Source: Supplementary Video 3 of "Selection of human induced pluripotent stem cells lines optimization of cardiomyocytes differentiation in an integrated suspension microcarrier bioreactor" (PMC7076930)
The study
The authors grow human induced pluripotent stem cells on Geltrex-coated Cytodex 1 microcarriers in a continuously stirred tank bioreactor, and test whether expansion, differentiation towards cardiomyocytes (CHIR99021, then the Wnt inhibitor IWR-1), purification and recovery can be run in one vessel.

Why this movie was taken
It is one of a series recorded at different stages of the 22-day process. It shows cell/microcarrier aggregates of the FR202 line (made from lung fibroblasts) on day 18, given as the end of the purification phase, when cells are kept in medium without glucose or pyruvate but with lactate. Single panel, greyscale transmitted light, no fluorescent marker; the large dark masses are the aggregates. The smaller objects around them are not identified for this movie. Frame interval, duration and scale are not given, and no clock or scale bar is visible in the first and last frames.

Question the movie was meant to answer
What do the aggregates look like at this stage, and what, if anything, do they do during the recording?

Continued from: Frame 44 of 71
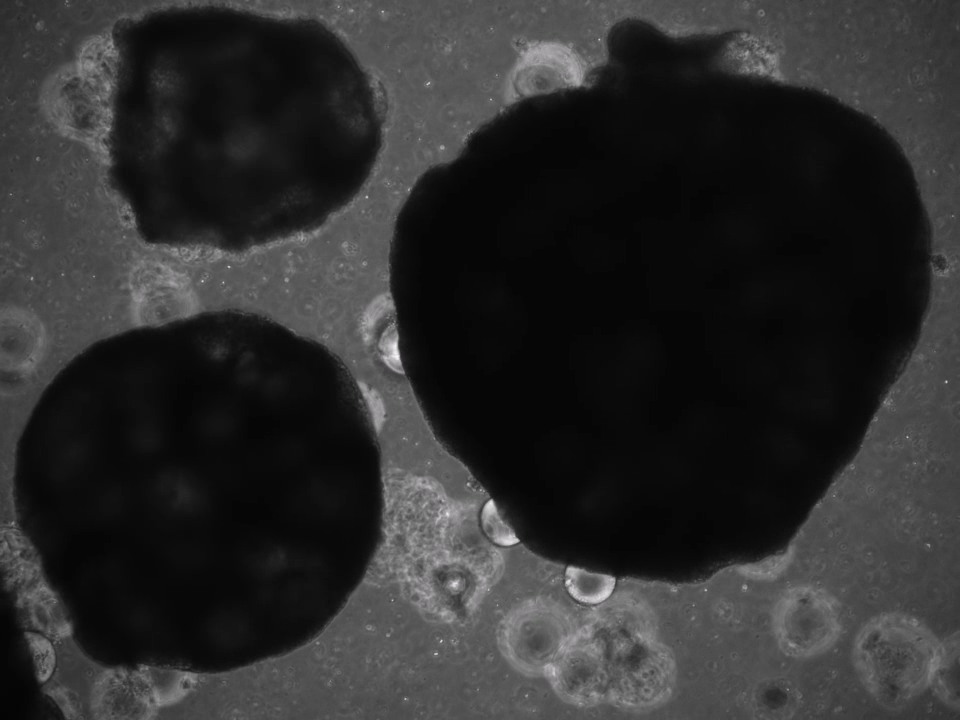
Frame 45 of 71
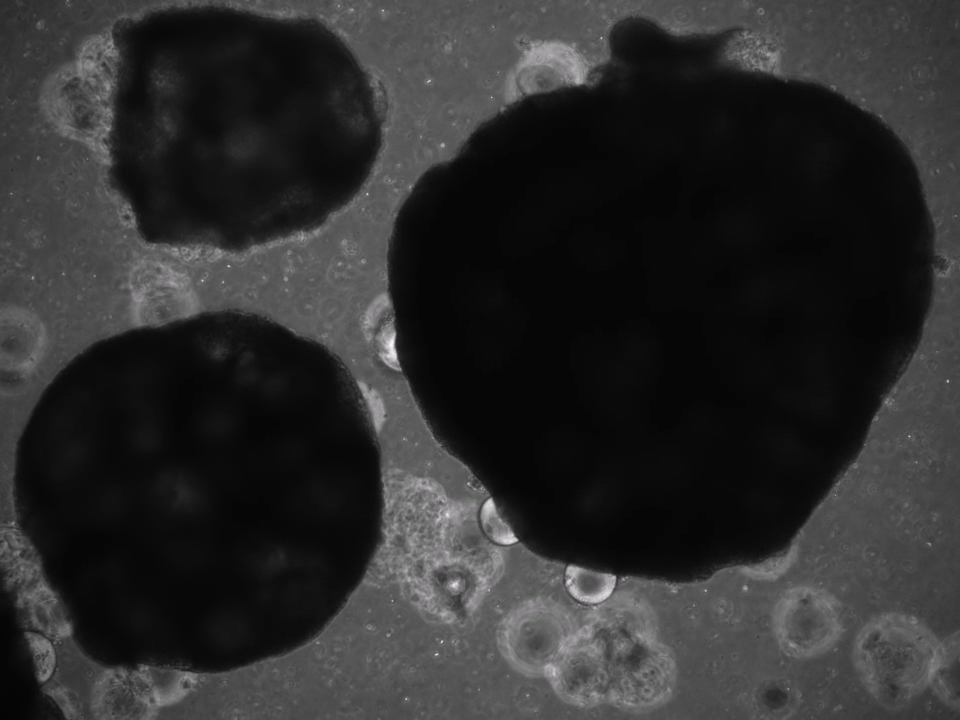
The largest aggregate begins relaxing from its third contraction. Both flanks spread apart in this one frame step: the near side again covers a little of its sphere, while the far side moves out toward its small particle. The lobe swings back away from the neighbours with its adjacent sphere following. The lower margin and its spheres do not sink back as the flanks spread, but lift by another trace.

Relaxation thus starts about two frame steps after the first clear shortening, as in the first beat. The second beat held its narrowing for roughly one step longer, a difference that coarse frame sampling could produce. The earlier arrival of this beat therefore did not obviously change the twitch itself. Variation probably lies mainly in when pacing cells reach threshold, while calcium removal and cross-bridge detachment run their usual course once triggered. Recovery is still under way, and the smaller aggregates remain still, again showing no response to this beat.

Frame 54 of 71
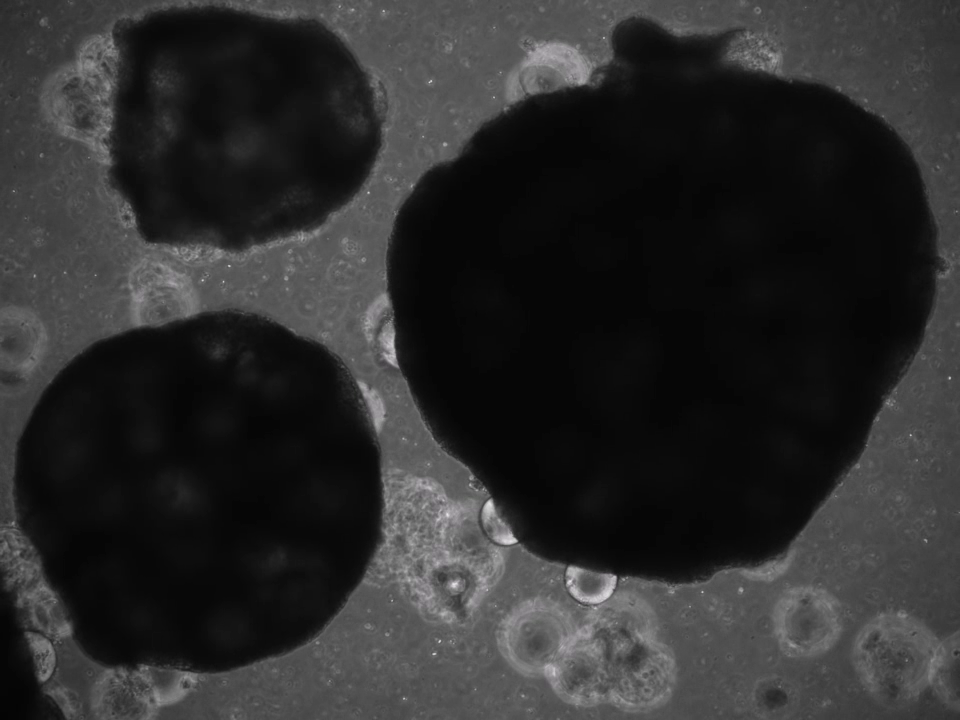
The largest aggregate completes its third relaxation and settles into another resting phase. Its near flank spreads back over the sphere and its far flank returns toward the small particle, while the lobe drifts a little farther from the neighbours. Nearly all of this recovery is over by frame 47, and the margins then hold still. The tissue has regained its resting width after each of the three beats, with no sign of lasting shortening. That suggests the cells, probably cardiomyocytes, can still supply enough ATP for calcium removal and cross-bridge detachment after days on lactate, although ATP and calcium were not measured. Its resting place has moved a step further toward the lobe side after each beat and scarcely drifts between them, so the beats themselves may be shuffling it along.

Pacing cells are probably drifting toward threshold again. Intervals of seventeen and fourteen frames would put the next beat near frames 57 to 60. The edge tissue jerks once more near frame 49, fifteen frames after its last jerk; at 9–10, 33–34 and 49 it keeps no fixed delay after the largest aggregate's beats. The round and upper small aggregates show no twitch here.

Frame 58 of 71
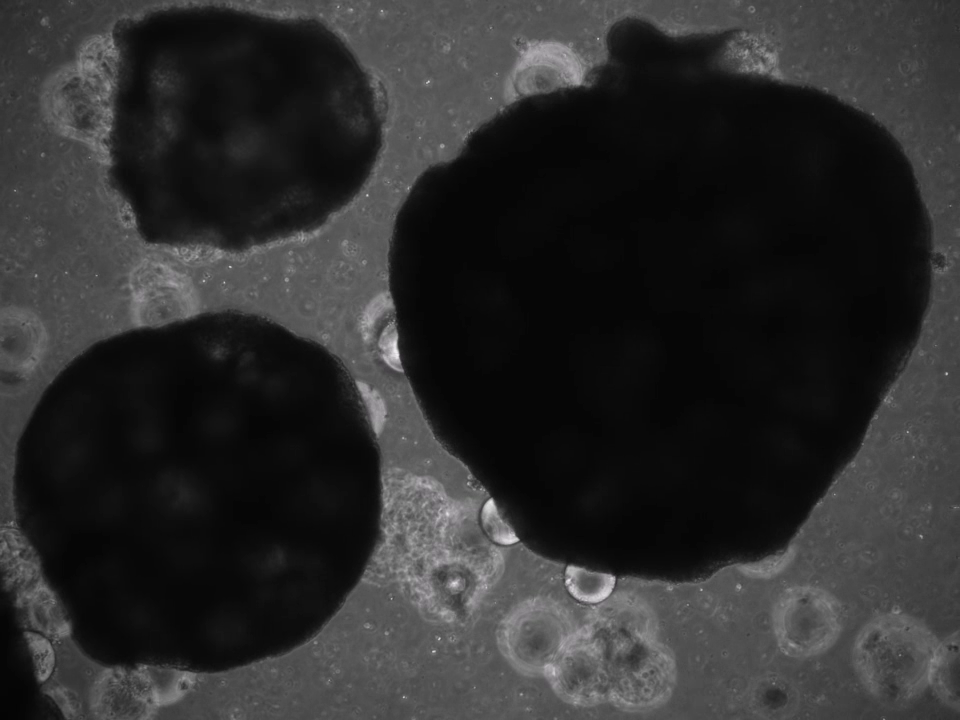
The largest aggregate rests until frame 56, then contracts a fourth time. At frame 57 the lobe swings toward the neighbours and the far flank draws in, while the near flank is pushed slightly outward. By frame 58 both flanks have converged: the near side uncovers more of its sphere and the far side pulls away from its small particle. The opening tilt has now come before clear narrowing in all four beats, as expected if activation or anchorage is fixed in the tissue.

Timed from the first clear inward pull of the near flank, the beats fall at frames 13, 30, 44 and 58, giving intervals of 17, 14 and 14 frames. One dominant group of pacing cells probably reaches threshold at a similar rate each time. Four beats are too few to tell a lasting rate increase from one long early pause.

The round aggregate twitches too at frame 58, narrowing along the same diameter and by the same 0.6% as at frame 38. It did not move at the largest aggregate's earlier beats, and twenty frames have passed since its own last twitch, so this match in time is probably two independent rhythms coinciding. The upper small aggregate stays still, and relaxation of the largest is not yet visible.

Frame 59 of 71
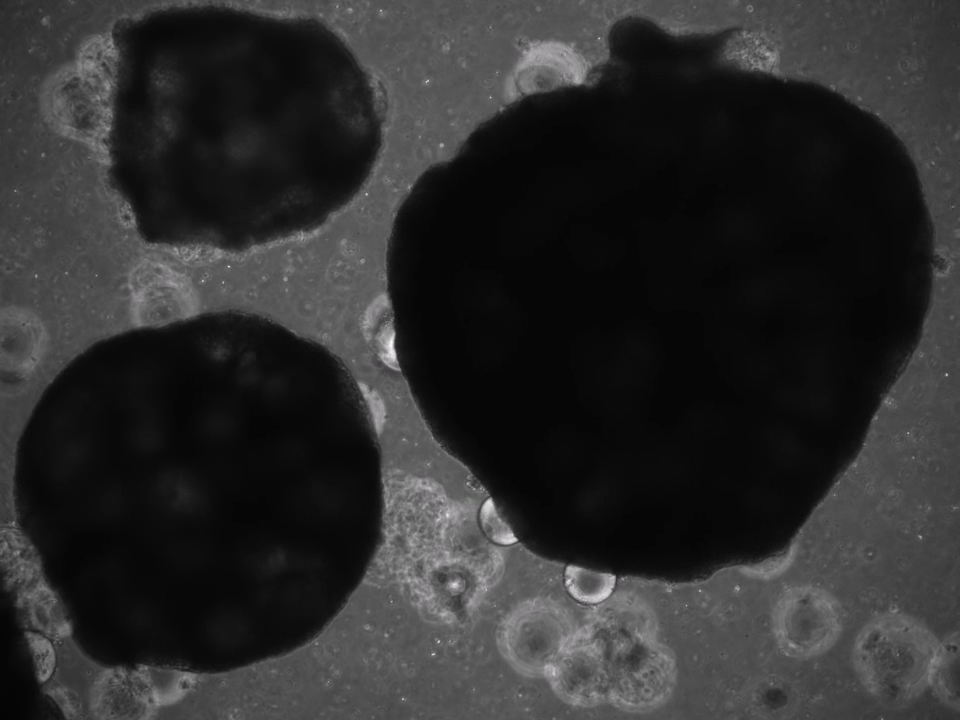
The largest aggregate starts relaxing from its fourth contraction. Both flanks spread apart in this one frame step: the near side again covers part of its sphere, and the far side moves back toward its small particle. The lobe swings away from the neighbours, while the sphere on the lower flank shifts slightly outward with the margin, as it did in the first relaxation.

Widening follows the near flank's clear pull by one frame, as in the first and third beats, so the second, with its extra held frame, is the exception. That beat also followed the longest measured interval. In cardiac muscle, longer rest can lengthen the action potential and allow more calcium release, but coarse sampling explains one frame equally well. Calcium removal is probably under way, with elastic matrix restoring width.

The round aggregate also relaxes in this step. Most of its narrowing is gone after one frame, while the largest has recovered only about half, so the smaller twitch is also the briefer one. Its upper margin again swings slightly as it recovers. The upper small aggregate stays still.

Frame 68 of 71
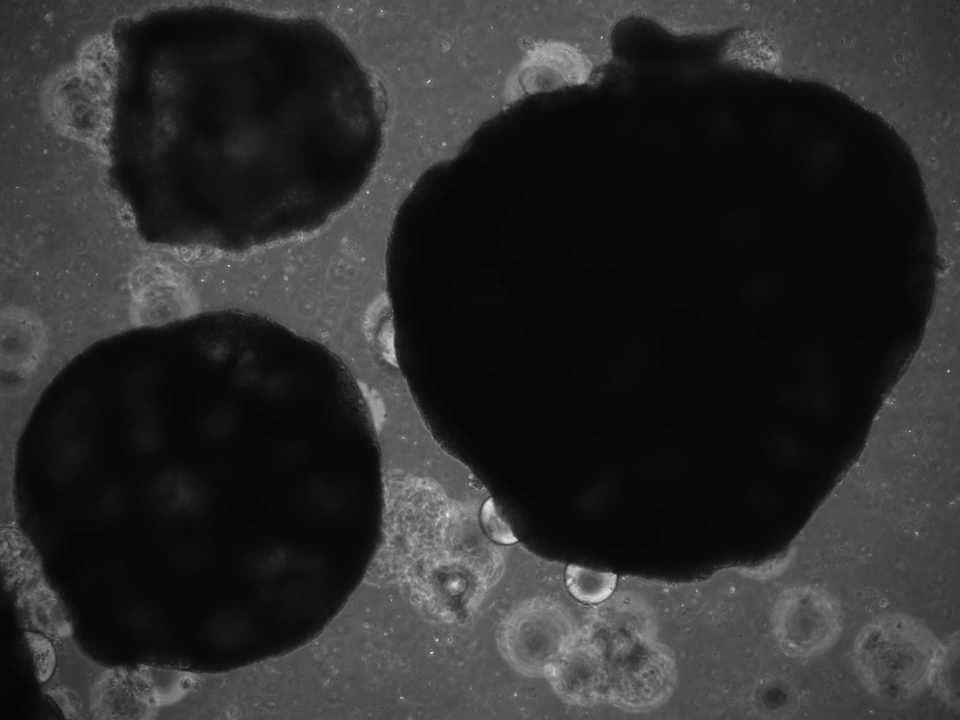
The largest aggregate finishes relaxing from its fourth contraction and rests again. Most of the remaining widening is over by about frame 61: the near flank covers more of its sphere, the far flank returns toward its small particle and the lobe settles away from the neighbours. The margins then hold nearly still to frame 68.

The tissue has now recovered its resting width after all four beats, with no visible contracture. In cardiomyocytes, poor ATP supply or calcium overload would be expected to slow or prevent full lengthening, so the contractile cells probably keep calcium removal and cross-bridge detachment working. This shows function, not purity: non-cardiac cells carried along passively would go unnoticed.

Pacing cells are probably depolarising toward threshold again. Another interval of fourteen frames would put the next clear pull near frame 72, just beyond the recording, though its onset could appear earlier. The round aggregate also rests, as its spacing of about twenty frames predicts, and neither the edge tissue nor the upper small aggregate twitches in this interval.

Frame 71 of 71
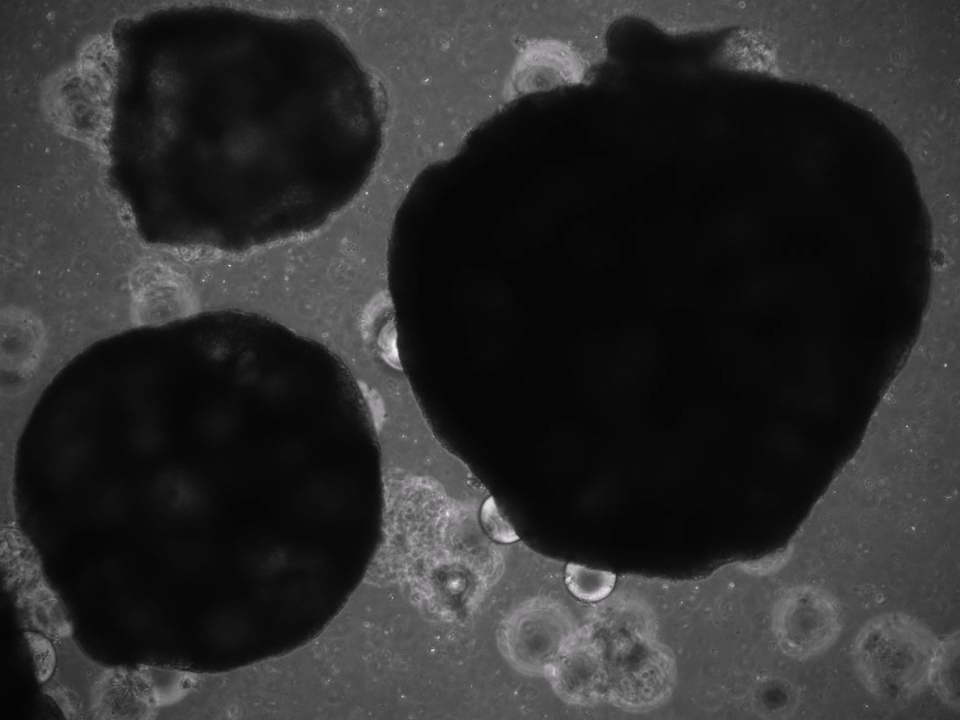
The largest aggregate starts a fifth contraction just as the recording ends. It rests through frame 69; at frame 70 the lobe swings toward the neighbours, the far flank begins to draw in, the lower margin lifts and the near flank is pushed slightly outward. In the last frame step both flanks converge, uncovering more of the near sphere and pulling away from the far particle. The opening tilt therefore comes first again, as in the four earlier beats, which suits a fixed activation site or a fixed anchorage. Peak and relaxation are not recorded.

The pull comes one frame earlier than I projected, giving intervals of about 17, 14, 14 and 13 frames. Pacing cells are probably reaching threshold a little sooner, though one frame is within sampling error.

The round aggregate stays still here, so it does not follow this beat. At the end of lactate selection, then, the largest tissue beats spontaneously and recovers between beats, probably through coupled cardiomyocytes. The round one twitches weakly on its own schedule, and the tissue at the field's edge may do so too. The upper small aggregate showed no twitch, and the culture's purity remains unknown.

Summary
The FR202 aggregates are cohesive tissues of iPSC-derived cells, probably built on and between microcarriers. The largest behaves like slow-beating heart muscle. It was quiet until frame 11, then contracted with clear pulls of the near flank at frames 13, 30, 44, 58 and 71. Each beat opened one frame earlier with a tilt of the lobe and far flank toward the neighbours, then narrowed the tissue by about 1.4–1.7% of its width. Most of the width returned within two or three frames of peak narrowing, and the tissue rested until the next beat; the fifth was cut off by the end of the recording.

The round aggregate also twitched, by about 0.6% along one diameter, at frames 38 and 58, with a probable missed beat near frame 19. The tissue at the field's edge jerked near frames 10, 34 and 49. The upper small aggregate showed no twitch.

Pacing cells probably reach threshold spontaneously and excite neighbours through gap junctions, so that a calcium rise shortens sarcomeres across each tissue. Calcium removal and elastic matrix would then restore width. None of these steps was measured. Loose clumps were tugged only by a trace, so whole-field drift cannot explain the beats.

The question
The movie largely answers this. At day 18 the aggregates are large, compact and mostly smooth-edged, with refractile spheres and granular clumps at or near their margins (frame 1). The largest contracts spontaneously and repeatedly: frames 12–14 show the first narrowing and the start of widening, 29–32 the second, 43–45 the third and 57–59 the fourth, with a fifth starting at 70. Intervals were about 17, 14, 14 and 13 frames. The round aggregate's weaker twitches came 20 frames apart, one while the largest rested. That is strong evidence for contractile cells, most likely cardiomyocytes, in the largest and good evidence in the round one. Beating rate in real time, cell identity, purity and survival remain unknown.

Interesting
The aggregates differ in strength and timing. The round one twitches less and more briefly than the largest, and the upper small one not at all. They may contain different fractions of cardiomyocytes, or differ in stiffness or pacing. In another microcarrier spinner process, using human embryonic stem cells, about 74% of aggregates beat and about half the cells were troponin T-positive [PMC4183116], so mixed behaviour is not surprising. I am confident of the difference, but not of its cause. Calcium dye and electrical pacing, then troponin T staining of the same aggregates, would separate these.

The largest aggregate shifts toward its lobe side in steps, by about 1.3% of its width in all, and turns slightly. Most of each step comes with a beat, and little drift occurs between beats, which favours uneven anchorage turning contraction into net movement over steady fluid flow or settling. I am sure of the steps, less sure of the mechanism. Blebbistatin should stop a beat-driven shift.

The largest aggregate's intervals shorten from about 17 to 13 frames. Pacing may be speeding up after handling, or warming under the microscope. With four intervals, confidence is low. Timed recordings at controlled temperature would test it.

